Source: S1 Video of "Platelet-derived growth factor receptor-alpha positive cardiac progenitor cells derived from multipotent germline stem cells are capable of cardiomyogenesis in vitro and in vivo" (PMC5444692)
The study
The authors culture mouse multipotent germline stem cells (mGSCs, from testis) as embryoid bodies, sort cells by the surface receptor PDGFRA, and test what the sorted cells become in culture and after transplantation into injured rat hearts.

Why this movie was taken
It belongs to the in vitro differentiation tests. Embryoid bodies were treated with BMP4 (50 ng/mL); PDGFRA-positive cells were sorted, re-aggregated for 2 days in N2/B27 medium with VEGF and bFGF, then re-plated on gelatin. The movie is cited for day 5 after plating. It is probably of these cells, but the text mentions FLK1-positive cells nearby, so this is not certain. Single panel, transmitted light, apparently live and unstained, with no fluorescent marker, labels, clock or scale bar. Frame interval and magnification are not stated; the file has 526 frames, about 233 distinct, so many repeat.

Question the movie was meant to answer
What do the cells do, if anything, during the recording, and where in the field?

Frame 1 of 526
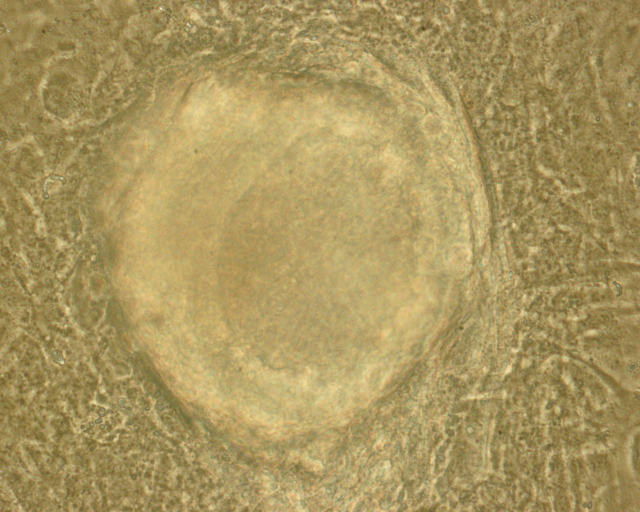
A rounded cell aggregate has attached to the gelatin and sits amid a dense sheet of flatter cells, some probably spread from it. These are probably PDGFRA-sorted descendants of mouse germline stem cells. In other pluripotent cultures, BMP4 drives cells toward mesoderm, and PDGFRA marks mesoderm that can form cardiac muscle, but also smooth muscle and fibroblast-like cells. The receptor alone therefore does not settle their fate, and re-aggregation restores the cell contacts that help differentiation along.

The functional test is probably whether any of these cells contract on their own. Immature cardiomyocytes depolarise spontaneously; calcium enters, triggers further release from internal stores and activates actomyosin, while gap junctions spread the excitation so that coupled cells shorten together. Non-contractile neighbours would be tugged passively, so the place where movement starts matters as much as movement itself.

At this moment the aggregate is intact and well anchored. Elongated cells wrap part of its margin in curved layers, and strands run from there into the surrounding sheet, paths along which force could pass. Its smooth, translucent interior could be thick out-of-focus tissue or a fluid-filled cyst. One unstained still can show neither contraction nor cardiac identity, so this frame serves as the resting reference.

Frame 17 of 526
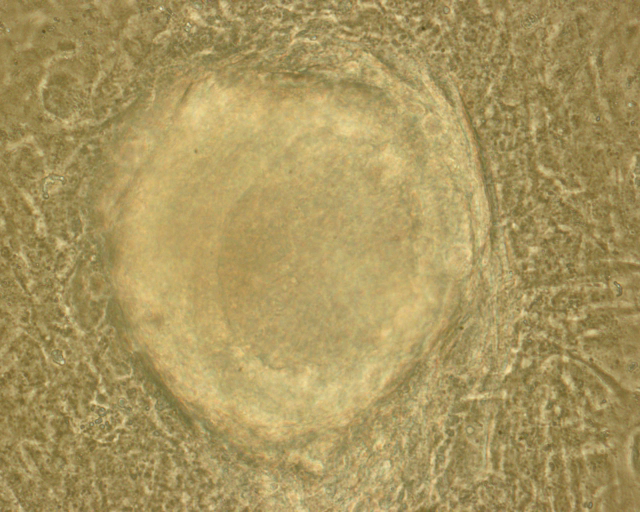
The aggregate shows no convincing contraction over this short stretch. Its margin, the layered cells wrapped around one side and the strands running into the surrounding sheet all keep their positions. Faint tonal shifts inside the aggregate are no larger than the flicker between neighbouring frames, so they cannot be read as shortening.

This quiet does not rule out cardiac muscle. If beating cells are present, they are probably between beats: in spontaneously active cardiomyocytes, calcium is pumped back into stores and out of the cell after each contraction, and the membrane then drifts slowly toward its next firing threshold. Equally, the aggregate may hold only non-contractile mesodermal derivatives, or a few beating cells too deep or too weak to move the thick tissue. With no known frame interval, this pause cannot be turned into a beat rate.

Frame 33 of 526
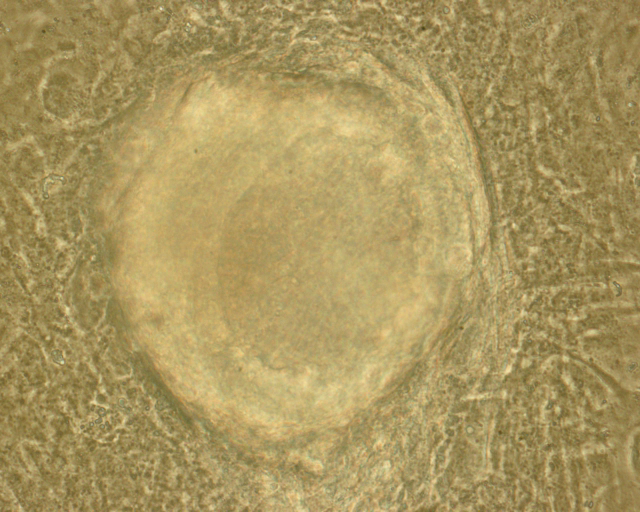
The aggregate contracts and relaxes once, the first convincing sign that it holds excitable, contractile cells. Its tapered end is drawn inward and rounds up from frame 18 to 20, and a small rounded structure beneath the layered cells shifts with it. The wall is still deformed at frame 22, then almost back to its resting outline by frame 25 and quiet through frame 33. Cells at the aggregate's foot are pulled toward it, by roughly 2% of its width, and nearby strands follow by much less, while the far sheet hardly moves. Tissue on opposite sides is drawn inward, so this is not stage drift, and these neighbours are probably tugged passively.

The parts of the wall do not move in step. The shoulder across from the layered cells bulges outward while the tapered end shortens, then sinks slightly inside its resting line as that end re-extends. It may be contracting a little later, or springing back past rest as the contents shift.

Such a brief twitch with full recoil fits a calcium transient spreading through coupled immature cardiomyocytes, then calcium reuptake and elastic return. Smooth muscle usually contracts more slowly, but the unknown frame interval prevents a firm exclusion. The earlier quiet now looks like a pause between beats, although the initiating cells cannot be located.

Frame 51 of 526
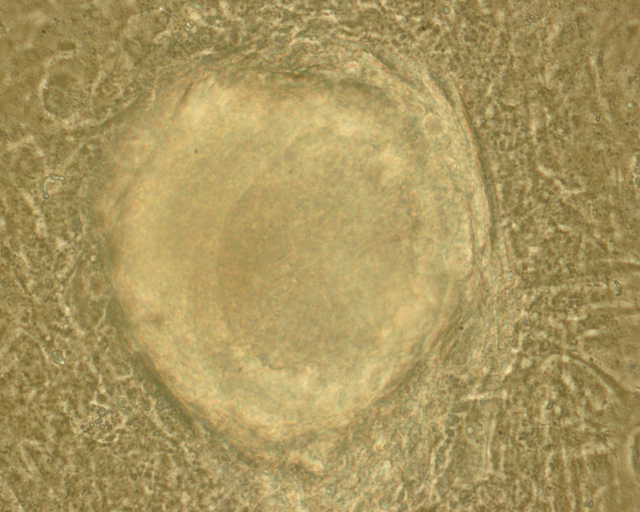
The aggregate stays relaxed throughout this interval. Its tapered end, the layered cells beside it and the faint inner boundary keep their positions, and no second twitch appears. A beat like the last one deformed the wall for several frames, so it would probably have been caught here.

The pause since recoil is now clearly longer than the contraction itself, so the tissue spends most of this stretch at rest. The wall returned to its earlier outline and has held it, which suggests that the twitch was a reversible active shortening rather than detachment or collapse. If the contractile cells are immature cardiomyocytes, calcium has probably been cleared and their pacemaker-like members are slowly depolarising toward threshold. A slow or irregular rhythm is equally possible, as is an isolated contraction. One beat cannot establish rhythmicity; a second twitch starting in the same place would.

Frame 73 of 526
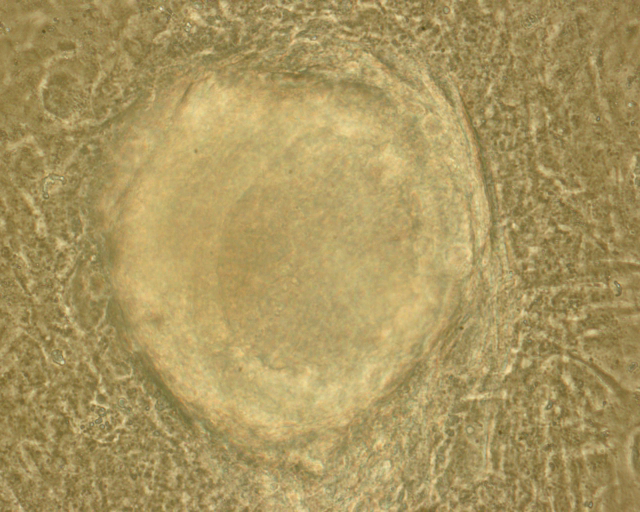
The aggregate beats a second time, so its contractile cells are firing repeatedly. It holds its resting outline at frame 55, but by frame 58 the tapered end has pulled in and rounded up, and the small rounded structure beneath the layered cells has shifted. Recoil is partial at frame 62 and essentially complete by frame 66, after which the tissue is quiet again. Shortening is thus quicker than relaxation, as expected if calcium release is abrupt and its clearance, with elastic recoil, takes longer.

The same wall deforms in the same way as before, which suggests the same coupled cells are recruited each time, probably by a shared pacemaker region whose position remains hidden. The distant sheet stays still. The two onsets lie 39 frames apart, making an isolated contraction untenable and spontaneous immature cardiac muscle more likely. One interval cannot show regularity, and movement alone cannot confirm cardiac identity.

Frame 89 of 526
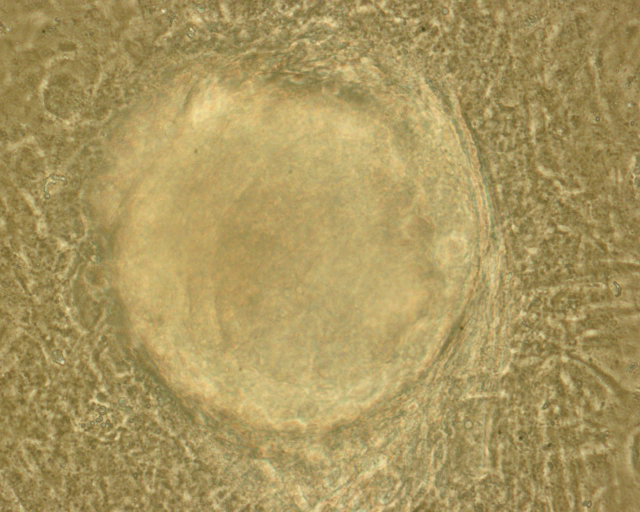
The aggregate fires a third time: it stays at rest through frame 86, and by frame 89 the tapered end has pulled in and the outline has become rounder. The shift from rest to strong shortening takes no more than three frames, consistent with near-synchronous calcium release in coupled cells. Relaxation has not yet begun.

Much of the wall takes part. The small rounded structure beneath the layered cells is displaced, the upper margin shifts, and the faint inner boundary loses its resting shape, partly perhaps because tissue moves through focus. The flank beside the tapered end and the shoulder across the aggregate from it both bulge outward. If the interior is a fluid-filled cyst, contractile cells in the wall would raise tension around a nearly constant volume and make it rounder; this remains a guess. The distant sheet again stays still.

Successive onsets are now 39 and 32 frames apart, which supports repeated spontaneous firing with a loose rhythm, as is common in immature cardiac cultures. Each picture is held for two or three frames, which limits how precisely that variation can be judged.

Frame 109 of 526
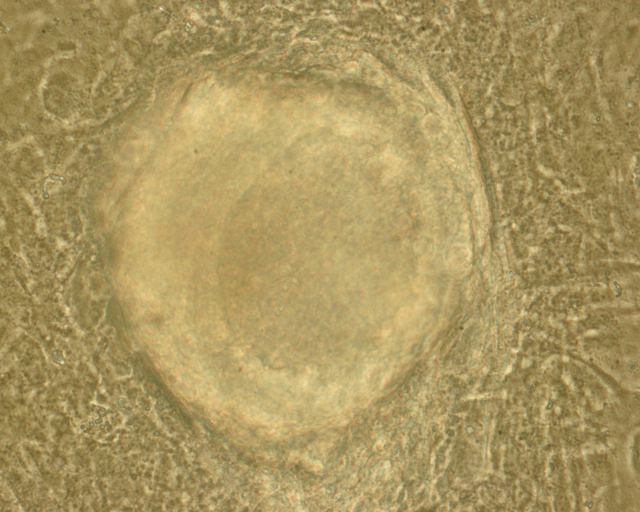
The aggregate relaxes from its third beat and returns to rest. At frame 92 the tapered end has begun to extend again and the faint inner boundary is reappearing. Most of the outline is recovered by frame 96, and little changes after frame 99. Recoil therefore takes several frames, against three or fewer for shortening, the same asymmetry as in the previous beat. If these are immature cardiomyocytes, calcium is probably being returned to stores and expelled, letting cross-bridges detach while stretched wall and matrix restore the shape.

The shoulder that bulged outward at frame 89 has dropped slightly inside its resting line by frame 92, just as the tapered end re-extends, so the two regions again move out of step. Late contraction there or elastic overshoot could explain it.

The inner boundary comes back in its earlier position, so it is probably a real tissue interface, perhaps a cavity lining, that each beat deforms. The small rounded structure beneath the layered cells settles back but looks less sharp at rest, suggesting the wall also moves in depth.

No fourth beat appears by frame 109, about 20 frames after onset; the earlier intervals of 32 and 39 frames would not yet predict one.

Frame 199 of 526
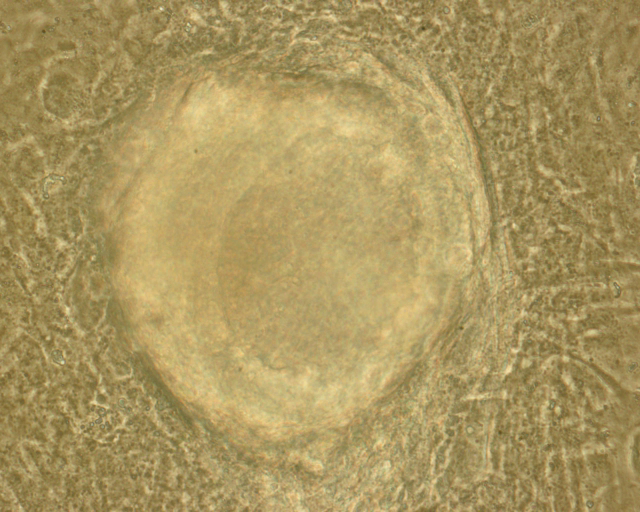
The aggregate beats three more times in this stretch, with onsets near frames 123, 157 and 184, and returns to rest each time. The intervals of 34, 34 and 27 frames show that the rhythm is loose: the last is clearly shorter than the earlier 32 and 39. If these are immature cardiomyocytes, pacemaker-like cells probably reach threshold at a varying pace.

The first of these beats is caught partly shortened at frame 123 and complete at 125, so force builds quickly but not instantaneously. In the third, the wall goes from rest at 183 to contracted at 184, is half recovered at 188 and is back at rest by about 193. Relaxation is therefore again slower than shortening.

While the tapered end pulls in, the flank beside it bulges outward and the wall becomes rounder. That favours the earlier guess of tension around a nearly constant volume, though not necessarily a fluid-filled cyst.

At frame 199 the outline, inner boundary and strands match those at frame 109, so repeated contraction has neither loosened the attachment nor left the tissue shortened. The far sheet hardly moves, so contraction appears confined to the aggregate. The steady behaviour strengthens the case for spontaneous cardiac-like muscle without proving its identity.

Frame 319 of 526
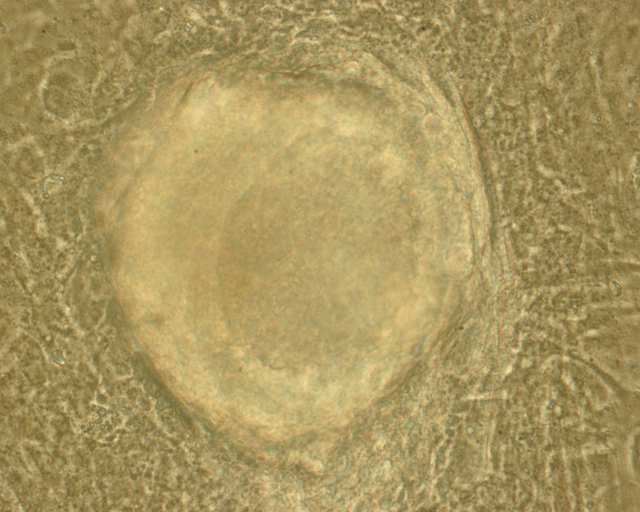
The aggregate beats three times in this stretch, with onsets near frames 222, 254 and 285, and returns fully to rest after each. The intervals since the beat near 184 are 38, 32 and 31 frames, so the short 27-frame interval before them was not the start of a lasting quickening.

In the last of these beats the wall is already contracted at 285 and still strongly so at 287, with its tapered end pulled in and the outline rounded. By frame 291 most of the outline and the inner boundary have recovered, while the small rounded structure beneath the layered cells still stands out; it settles by about frame 295. That lag may mean this part of the wall relaxes later, or that it is still returning in depth.

The tissue then stays quiet through frame 319, at least 24 frames of rest and 34 frames after onset, still within the intervals of 27 to 39 frames seen so far. If these are immature cardiomyocytes, their calcium handling and pacemaking remain effective, with no sign of fatigue. The resting shape matches frame 199, and the distant sheet stays still, so the contractions remain reversible and confined to the aggregate.

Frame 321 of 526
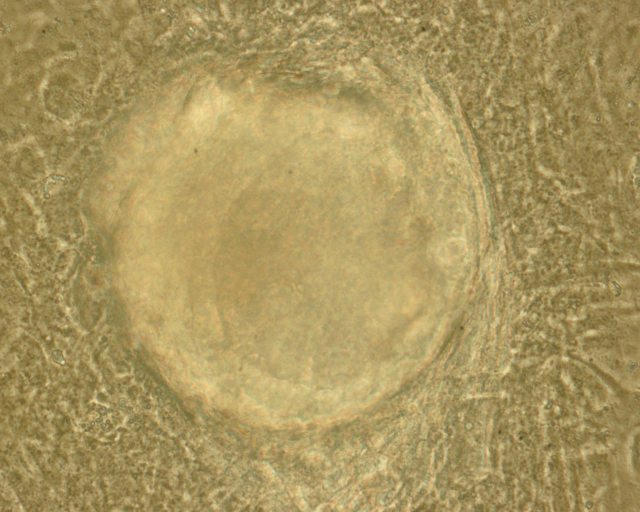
The aggregate fires again, going from rest at frame 319 to strong shortening by frame 321. This tightens the earlier limit of three frames for the upstroke, and because many frames repeat, it may amount to a single captured step. No wave is seen crossing the tissue in that step, so excitation probably spreads through the coupled cells faster than the camera samples, which again hides the pacemaker site.

The tapered end retracts while the flank nearest the strands bulges outward, as does the shoulder across the aggregate from it; the flank on the other side of the tapered end hardly moves. The outline becomes nearly circular. The inner boundary loses its resting shape and the small rounded structure beneath the layered cells stands out, as in earlier beats. The repeated pattern supports tension around a nearly constant volume, with the same contractile cells probably recruited each time.

This onset comes 36 frames after the one at frame 285, within the 27 to 39 frames seen so far, so the loose rhythm persists. The distant sheet stays still.

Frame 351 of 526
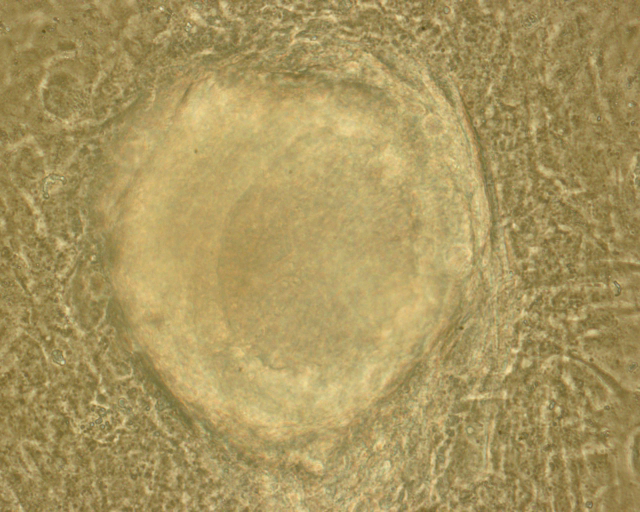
The aggregate relaxes from the beat caught at frame 321 and then rests. By frame 326 its tapered end has begun to push out again and the inner boundary is reappearing, although the small rounded structure beneath the layered cells still stands out. Most of the outline is back by frame 328, about seven frames after onset, and little changes from frame 331 to 351. Recovery thus takes several captured steps, against one for the upstroke, which again supports slower relaxation.

If these are immature cardiomyocytes, calcium is probably being cleared gradually while the stretched wall and matrix pull the tissue back. The rounded structure again settles late, as after the beat at frame 285, so the lag is probably a consistent feature of this part of the wall, whether from later relaxation or return in depth.

No new beat is seen about 30 frames after onset, which is within the 27 to 39 frame intervals seen so far.

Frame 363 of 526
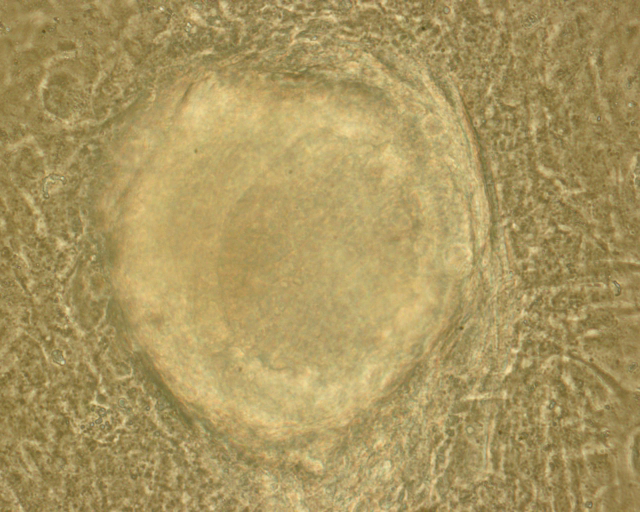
The aggregate beats again and returns to rest. It is relaxed at frame 351, strongly shortened by 353 and already recoiling at 355, when the wall is still rounded but the inner boundary is reappearing. Most of the tapered end has extended again by 357, and little changes from 359 to 363. The upstroke again takes at most two frames and recoil about four to eight, so relaxation remains slower.

Cells at the aggregate's foot are pulled in as the tapered end retracts, then settle with it, while the sheet farther away stays still; they are probably tugged passively. The small rounded structure again settles late, still distinct at 357.

This onset comes about 32 frames after the last, within a loose rhythm of 27 to 39 frames. If these are immature cardiomyocytes, their pacemaking and calcium cycling remain stable, although movement alone still cannot identify the cells.

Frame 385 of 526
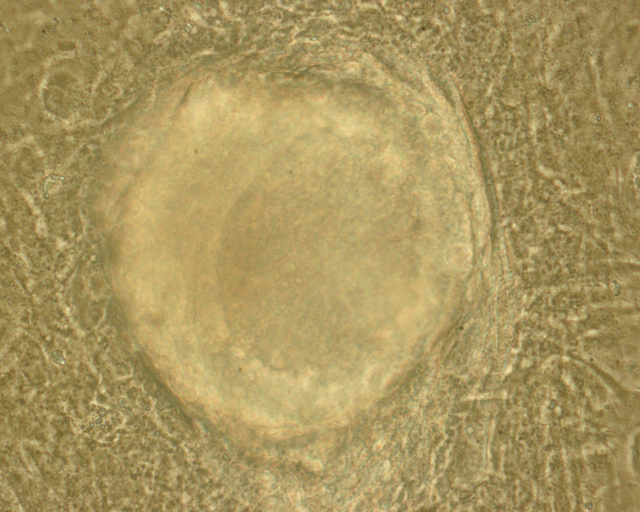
The aggregate rests through frame 383, then its wall begins to move again at frames 384 to 385 as the next beat starts. The shift is small compared with the full rounding at frames 321 and 353: the tapered end has drawn in by only about a quarter of its usual retraction, the inner boundary changes shape and the lining tissue looks smoother. The distant sheet stays sharp and still, so neither stage drift nor a change of focus explains it well.

This is an early, partly shortened state, with calcium-driven force probably only beginning to tension the wall. It cannot be recoil from a missed peak, because the tissue is at rest immediately before it and the movement is inward. The shoulder across the aggregate, which bulges at full contraction, has hardly moved yet, and the small rounded structure that stands out during recoil does not do so here.

Activity returns about 31 frames after the previous onset, after roughly 20 frames of rest. That fits the loose spacing and suggests that the pacemaking cells, if cardiac, still drive the tissue.

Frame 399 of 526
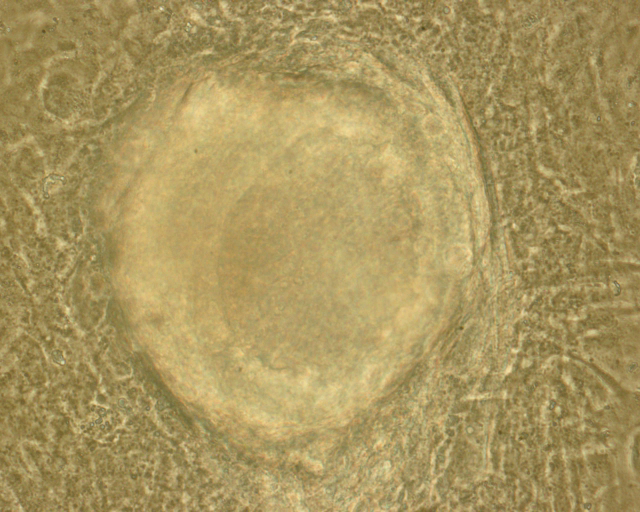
The aggregate completes the beat that was starting at frame 385 and returns to rest. Shortening peaks at frames 386 to 388, when the tapered end has pulled in and the wall is nearly circular. With the intermediate state at 385, this shows that force builds progressively, though still within a few frames, as expected while calcium rises and cross-bridges engage in coupled muscle cells.

Recoil is under way at 390 and mostly complete by 392, with only slight settling to 399, so relaxation again takes longer than the main upstroke. The small rounded structure still stands out at 390 and is fading at 392, repeating its late return. The shoulder across the aggregate bulges at peak and lies slightly inside its resting line at 390, again out of step with the tapered end.

At peak, the flank beside the tapered end bulges over or against the elongated cells alongside it. Cells a little farther out are not pushed away; most hold their place or are drawn slightly toward the aggregate, as are those at the foot and along the opposite margin. These neighbours are therefore probably pulled passively through their attachments, and the far sheet hardly moves. The full cycle supports stable, spontaneous cardiac-like beating, without confirming cell identity.

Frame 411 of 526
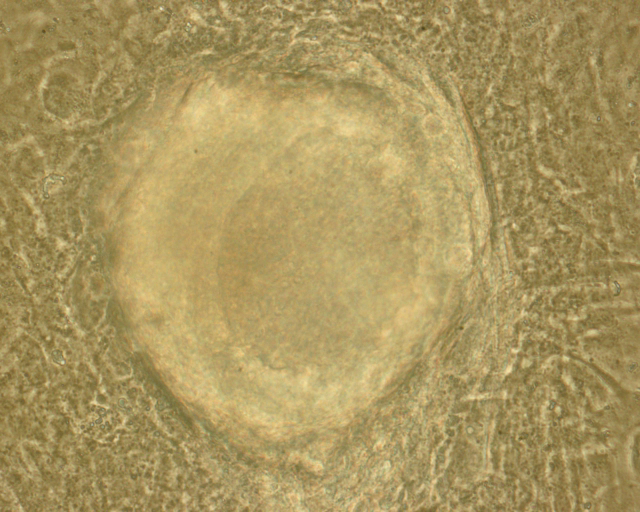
The aggregate stays at rest between beats. Its tapered end, flanks and inner boundary hold their positions from frame 399 to 411, and the remaining faint tonal changes are no larger than flicker between neighbouring frames. The slight settling seen up to frame 399 has therefore ended, and the wall shows no slow creep or residual tension that would suggest incomplete relaxation.

This quiet comes 27 frames after the onset at frame 384, equal to the shortest interval seen so far, so a missing beat is unremarkable here and does not suggest a failing rhythm. If these are immature cardiomyocytes, their calcium is probably back near resting level while pacemaker-like cells drift toward threshold, a process that unstained tissue cannot show. If the rhythm stays within its range of 27 to 39 frames, the next contraction should begin by about frame 423.

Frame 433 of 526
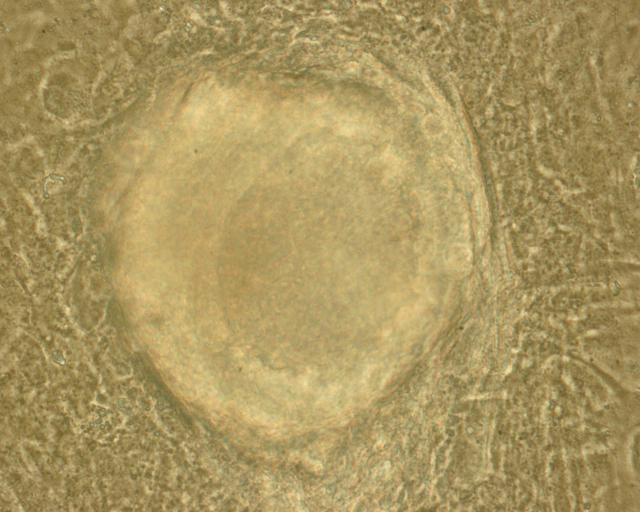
The aggregate fires as expected: it is at rest at frame 415, strongly though not fully shortened at 416 and fully contracted at 418. The onset comes 32 frames after the one at 384, so the pacemaking cells, whatever their identity, are still setting a loose but persistent rhythm late in the recording. In immature cardiomyocytes, this would mean that each pause ends when spontaneous depolarisation again reaches threshold.

The tapered end retracts into a smooth arc as its flank bulges toward the elongated cells alongside, the same whole-wall rounding as before. At 422 the wall is partly re-extended and the inner boundary is returning. By 426 the resting shape is essentially restored, and it holds to 433. Recoil thus again outlasts shortening. The small rounded structure is prominent at peak and at 422 but has settled by 426, so its displacement belongs to the whole beat, with no extra lag resolved here. The distant sheet stays still.

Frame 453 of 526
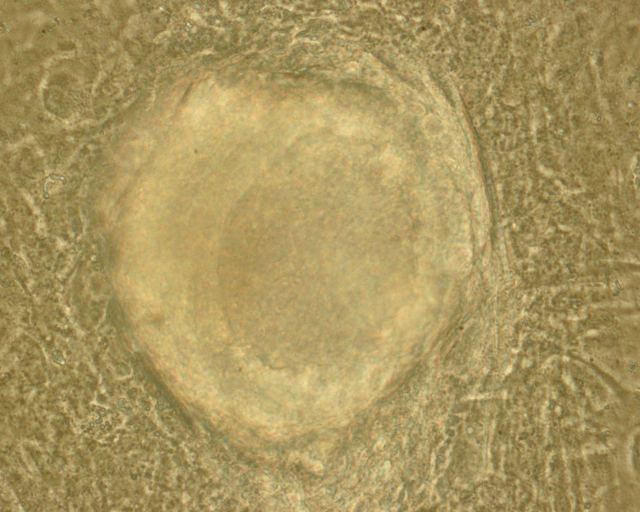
The aggregate stays at rest throughout this interval. Its tapered end, flanks and inner boundary hold their places from frame 433 to 453, the small rounded structure beneath the layered cells remains settled, and the surrounding sheet is also still. Earlier beats deformed the wall for several frames, so a full contraction is unlikely to have slipped by unseen.

The contractile cells have now gone 37 frames since the onset at frame 416, longer than the recent spacing of about 32 but still within the 27 to 39 frames seen so far. The next beat is therefore due. If these are immature cardiomyocytes, small differences in how fast pacemaker-like cells depolarise could explain such variation, though repeated frames blur it too. One long pause does not show slowing; a beat soon after frame 453 would keep the loose rhythm intact, while a much longer silence would weaken it.

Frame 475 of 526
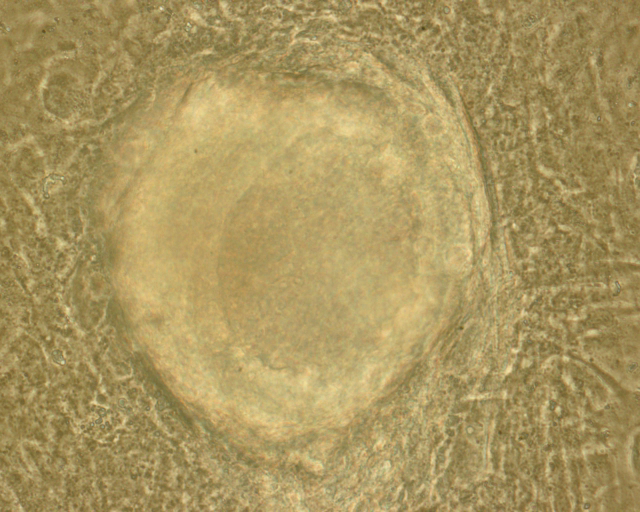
The aggregate fires again almost immediately after frame 453, so its contractile cells were not falling silent. Shortening begins at frame 455, 39 frames after the previous onset, which matches the longest earlier interval, between the first two beats. If these are immature cardiomyocytes, modest variation in how fast pacemaker-like cells reach threshold would explain this; one long interval does not establish slowing.

At 457 the tapered end is still retracted and the wall rounded, but recoil has begun. The wall opposite the tapered end also takes part: its upper margin shifts, and the shoulder beside it, which bulged outward at 455, has now drawn in from the neighbouring sheet to slightly inside its resting line. The two regions are therefore out of step, as in earlier beats, either because the shoulder shortens later or because it springs back past rest. Movement thus reaches across the whole aggregate, though the actively shortening cells remain unlocated.

At 460 the wall is partly re-extended, with the small rounded structure still prominent. Both are back at rest by 464 and hold to 475. This full recovery after the longer pause argues against fatigue.

